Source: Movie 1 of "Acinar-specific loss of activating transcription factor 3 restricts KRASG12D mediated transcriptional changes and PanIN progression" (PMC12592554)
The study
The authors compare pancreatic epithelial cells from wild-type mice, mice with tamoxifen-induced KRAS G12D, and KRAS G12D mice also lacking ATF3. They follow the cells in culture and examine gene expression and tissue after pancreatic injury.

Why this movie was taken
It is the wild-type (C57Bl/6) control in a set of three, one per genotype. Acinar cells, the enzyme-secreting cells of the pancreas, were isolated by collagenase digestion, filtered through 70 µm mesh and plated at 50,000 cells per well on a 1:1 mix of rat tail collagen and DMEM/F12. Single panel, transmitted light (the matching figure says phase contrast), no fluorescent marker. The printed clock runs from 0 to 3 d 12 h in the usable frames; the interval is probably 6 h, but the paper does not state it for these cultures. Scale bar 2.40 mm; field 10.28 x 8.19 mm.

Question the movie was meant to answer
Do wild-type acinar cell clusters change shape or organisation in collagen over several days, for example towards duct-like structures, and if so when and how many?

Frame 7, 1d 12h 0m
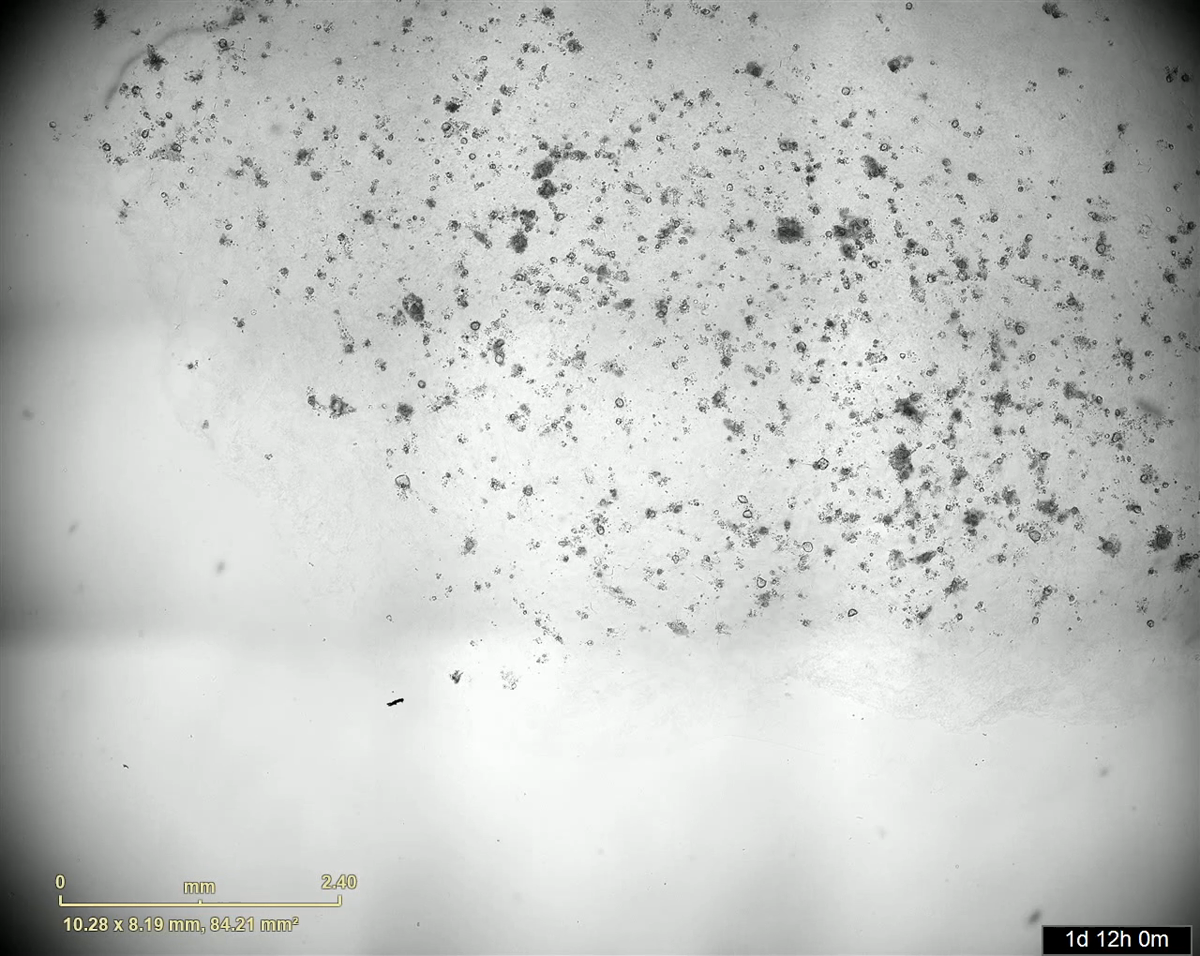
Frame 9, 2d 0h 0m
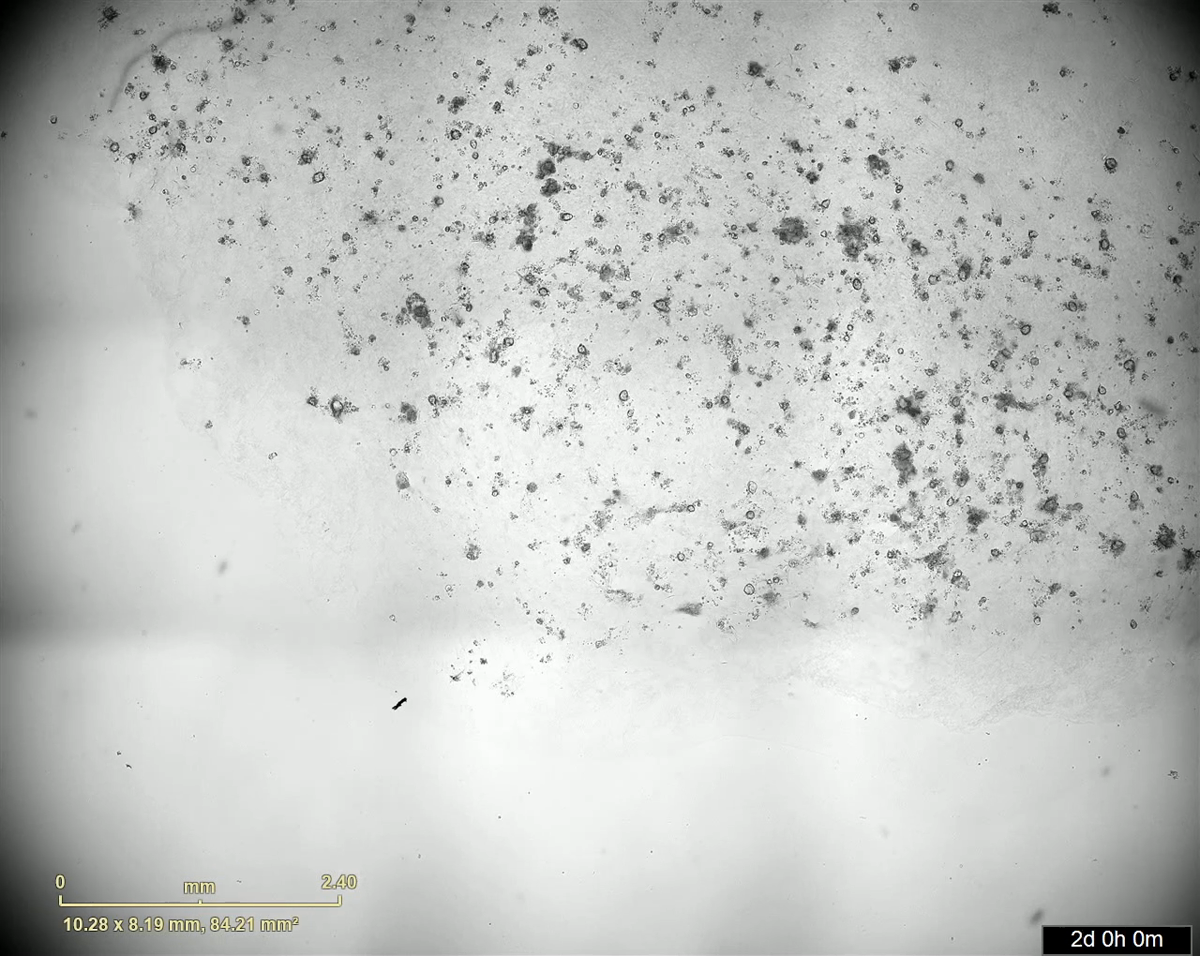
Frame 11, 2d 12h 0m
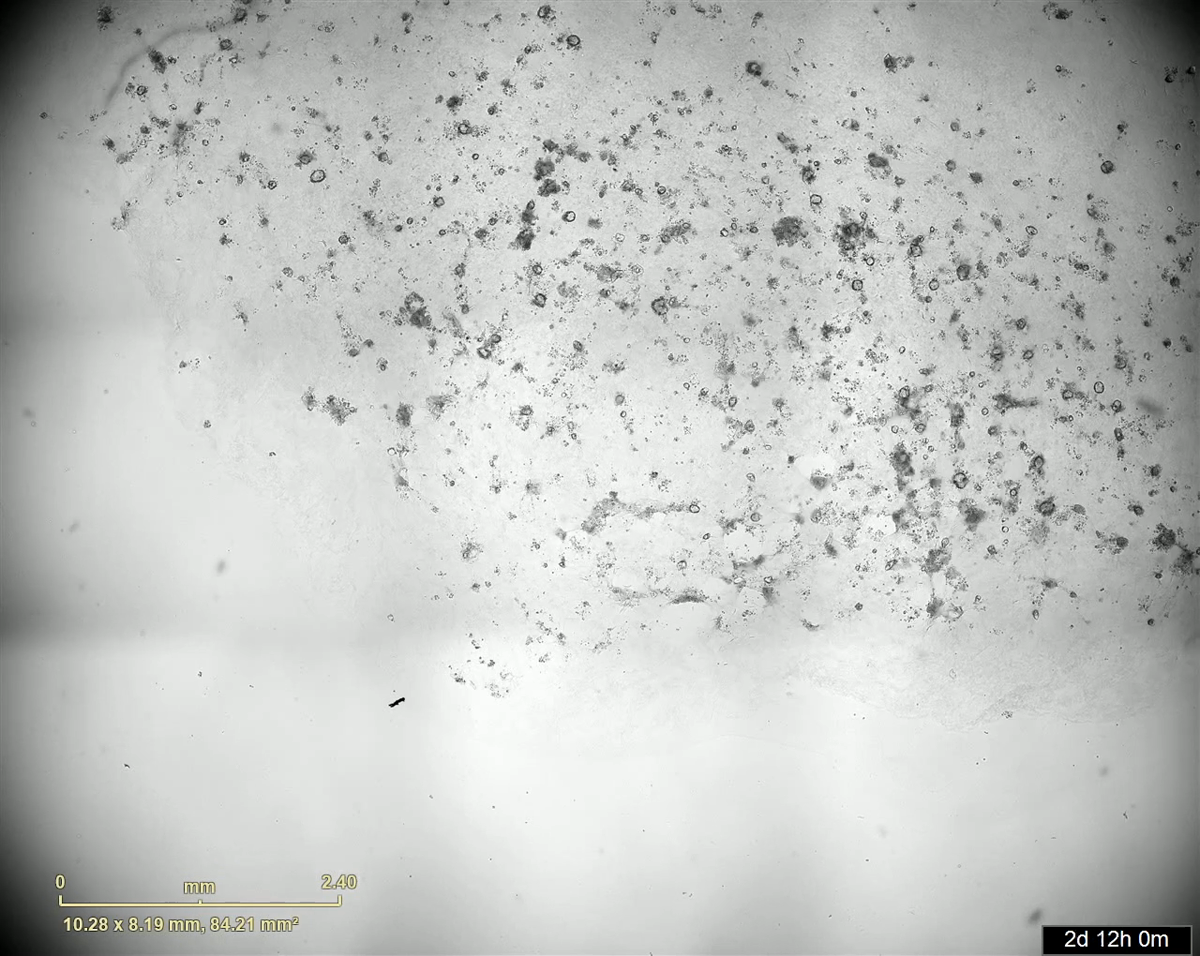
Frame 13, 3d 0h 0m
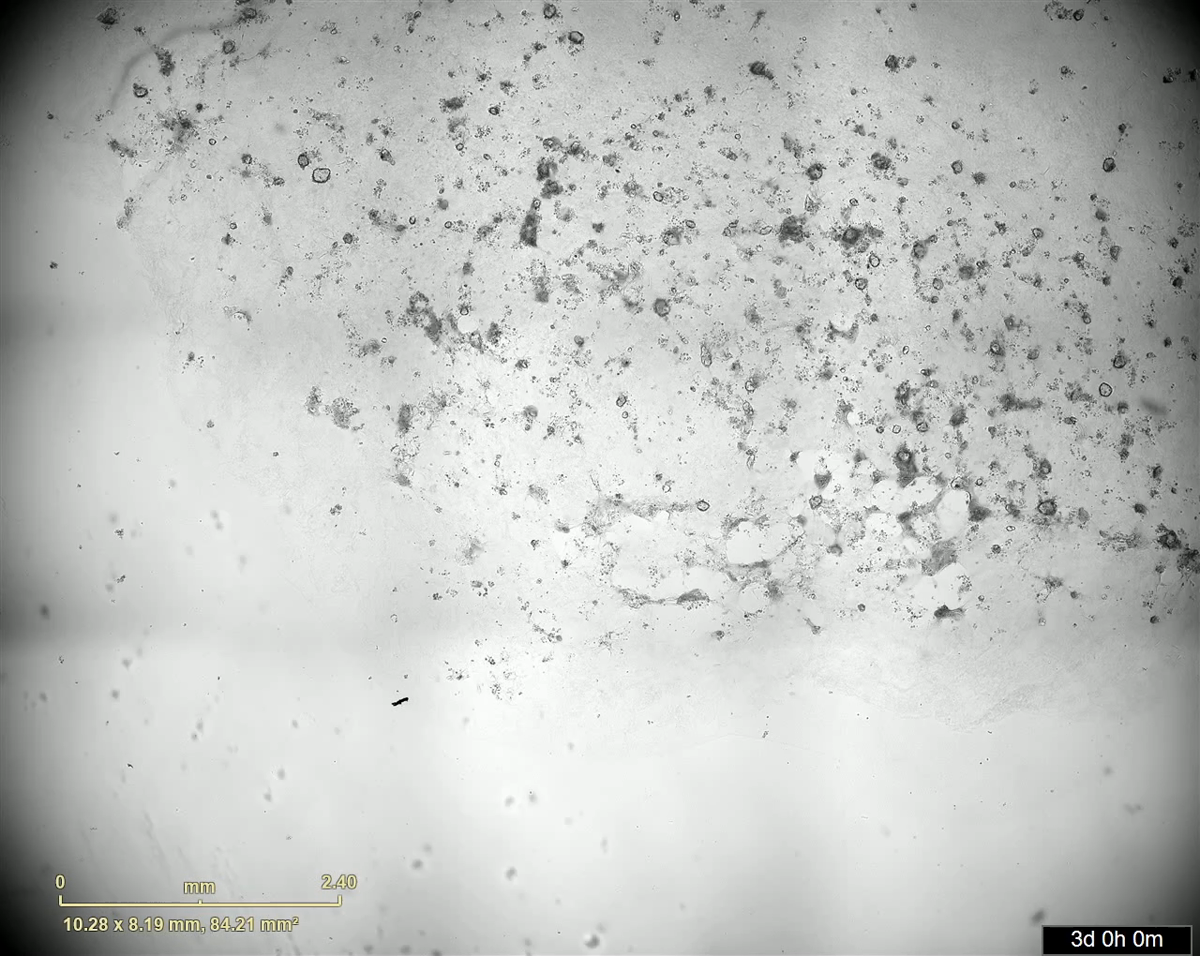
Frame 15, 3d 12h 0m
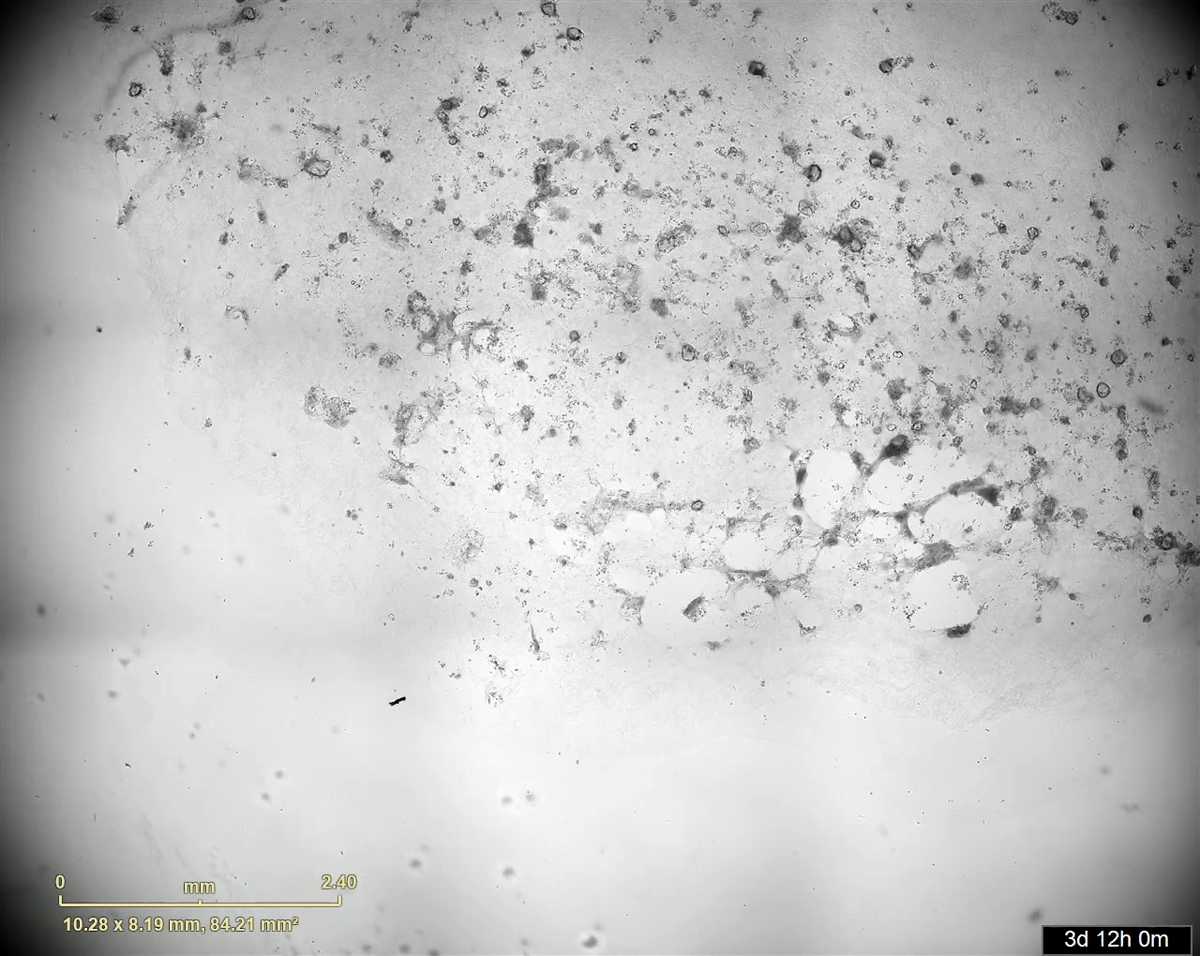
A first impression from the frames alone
Lumen loss and matrix pulling rise in the same period, as if cells switch from holding a lumen to pulling on collagen. Seen: clear rings peak around frame 9 and are clearly fewer by frame 13, while cell bands form and the first matrix openings appear at frames 9-10 and enlarge through frame 15. In the sparse left-margin group, the ragged cluster loses its clear centre between frames 9 and 10, and the nearby oval cyst is opaque by frame 9. By frames 12-15 both, and their right-hand neighbour, are flatter, paler and spread, with no large opening yet beside them. Established: lumen upkeep needs apical-basal polarity and sealed junctions, and force on the matrix can disturb both. Inference: a change of cell state, not only damage from nearby tearing, may end the cysts. Against a simple rule, one ring beside the openings persists and the upper-left cyst keeps growing.

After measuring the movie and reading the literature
Pancreas cell cysts collapse as gel openings appear
In one dish of normal mouse pancreas cells, 53 of 89 small hollow balls followed from day 2 lost their hollow centre over the next day and a half (15 kept it, 21 unclear), including 33 lying more than half a millimetre from any hole opening in the gel; why they close was not tested.

Acini cultured in collagen often hollow into small cysts, the culture form of acinar-to-ductal metaplasia. The reader saw these rings decline as cells opened the gel, and proposed a switch from holding a lumen to pulling on matrix.

First, what could not be tested. The switch needs a contractility block, junction or polarity stains, a death dye and z-stacks. None exists here, so cause and cell state remain open. Whether loss speeds up after frame 9 was not measured either.

What is seen: of 89 clear rings marked at frame 9 and followed in aligned strips, 53 lost the lumen by frame 15, 15 kept it and 21 could not be scored. Scoring was by eye, by one scorer, unblinded. New rings partly replace lost ones: the hand count falls only from 89 to 76 by frame 13, and not at all in the upper half (49 to 48). A modest detector, with precision 0.40-0.56, shows a plateau at frames 7-11 and about half as many at 14-15; an earlier detector rose instead and was rejected for false hits. The left-margin cases are as described.

Does tearing explain it? Not wholly: 33 of 44 scored rings beyond 500 µm of hand-drawn openings were lost, against 20 of 24 nearer (p = 0.55). This is no detected difference, not equality. And 35 of 53 losses came in the same frame as, or after, the nearest opening appeared; only 18 came before. So closing does not generally precede opening, and gel tension transmitted beyond visible holes fits too. One cluster, (819,462), shows ring, opaque mass and adjacent opening in turn. Some lost rings spread; others become compact clumps. Two tracks grey and recover, so focus contributes.

The APK and KRAS collagen movies, one well each, also lose rings around the time bands and openings appear, earlier than in wild type. The detector was not validated there, and KRAS gel retraction hides rings. Genotype cannot be credited.

The paper reports cyst-like structures in some wild-type acini by day 5 and KRAS acini embedding in collagen. Figure 2B, which I viewed, shows wild-type rings at its last time. Supplementary legends, read but not viewed, describe no collagen culture. I found no mention of cyst loss. The nearest paper opened, PMC6374992, shows excess ROCK-driven contractility preventing cysts in collagen. What is left is a counted loss of formed cysts in untreated wild-type culture, cause unknown: a new case of a known kind.

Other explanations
1. Local tearing ends cysts. Seen beside a few rings, such as (749,589), (958,575), (950,502). The 35 of 53 losses at or after the nearest opening allow it a larger part than distance alone suggests; against it as the whole cause, 33 of 44 scored far rings were also lost. About 15%.
2. Tension or softening passed through the gel beyond visible openings. Fits loss without clear distance dependence, the timing, and the order in all three wells; cannot be ruled out. About 20%.
3. Rupture, leakage or death, with or without later spreading. The source found collapsed APK organoids in Matrigel mostly propidium iodide positive. Expanding patches argue against death in those cases only. About 15%.
4. Focus or sinking. At least two tracks (960,123) and (624,396) grey and then show a ring again, so some losses, and some of the 21 ambiguous tracks, may be focal. Against it as the main cause: changed outlines while adjacent rings stay sharp. About 5%.

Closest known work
Nearest opened: PMC6374992 (passages). DDR1 inhibition in epithelial cells in collagen gives aggregates instead of cysts through excess ROCK-driven contractility, corrected by ROCK inhibition. Same: contractility opposed to lumen in collagen. Different: MDCK and other lines, failed formation, induced. Left as new: counted loss of already formed cysts in untreated wild-type acinar culture, without its cause.
PMC12592554 (source, opened): cysts form, collagen accumulates; cyst loss not mentioned.
PMC7564199 (passages): acinar culture review; spontaneous ADM in matrix up to 10 days; no cyst collapse in passages read.
Not opened, abstracts only: PMC9445099 (PDAC organoids in collagen, matrix deformation during building of lumen-bearing branches); PMC11269295 (lumen formation in PDAC organoids); PMC8115695 (mammary organoids plastically reorganise collagen); PMC9440259 (drug reversal of ADM).

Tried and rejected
Template ring detectors dropped: one gave no output, one was slow and fired on gaps, one missed visible rings and rose with time, against my reading (87 at frame 9 to 136 at frame 15 for radius 5 px or more; overlays show false hits). A first random forest gave no output. The automatic opening mask caught only pieces; hand-drawn circles were used. The frame-6 cohort of 40 was viewed but not scored, so no early loss rate is claimed. Withdrawn from the first version: that most losses take a single 6 h step and that many leave a spread patch (neither was counted), and that closing generally precedes openings (18 of 53 only).

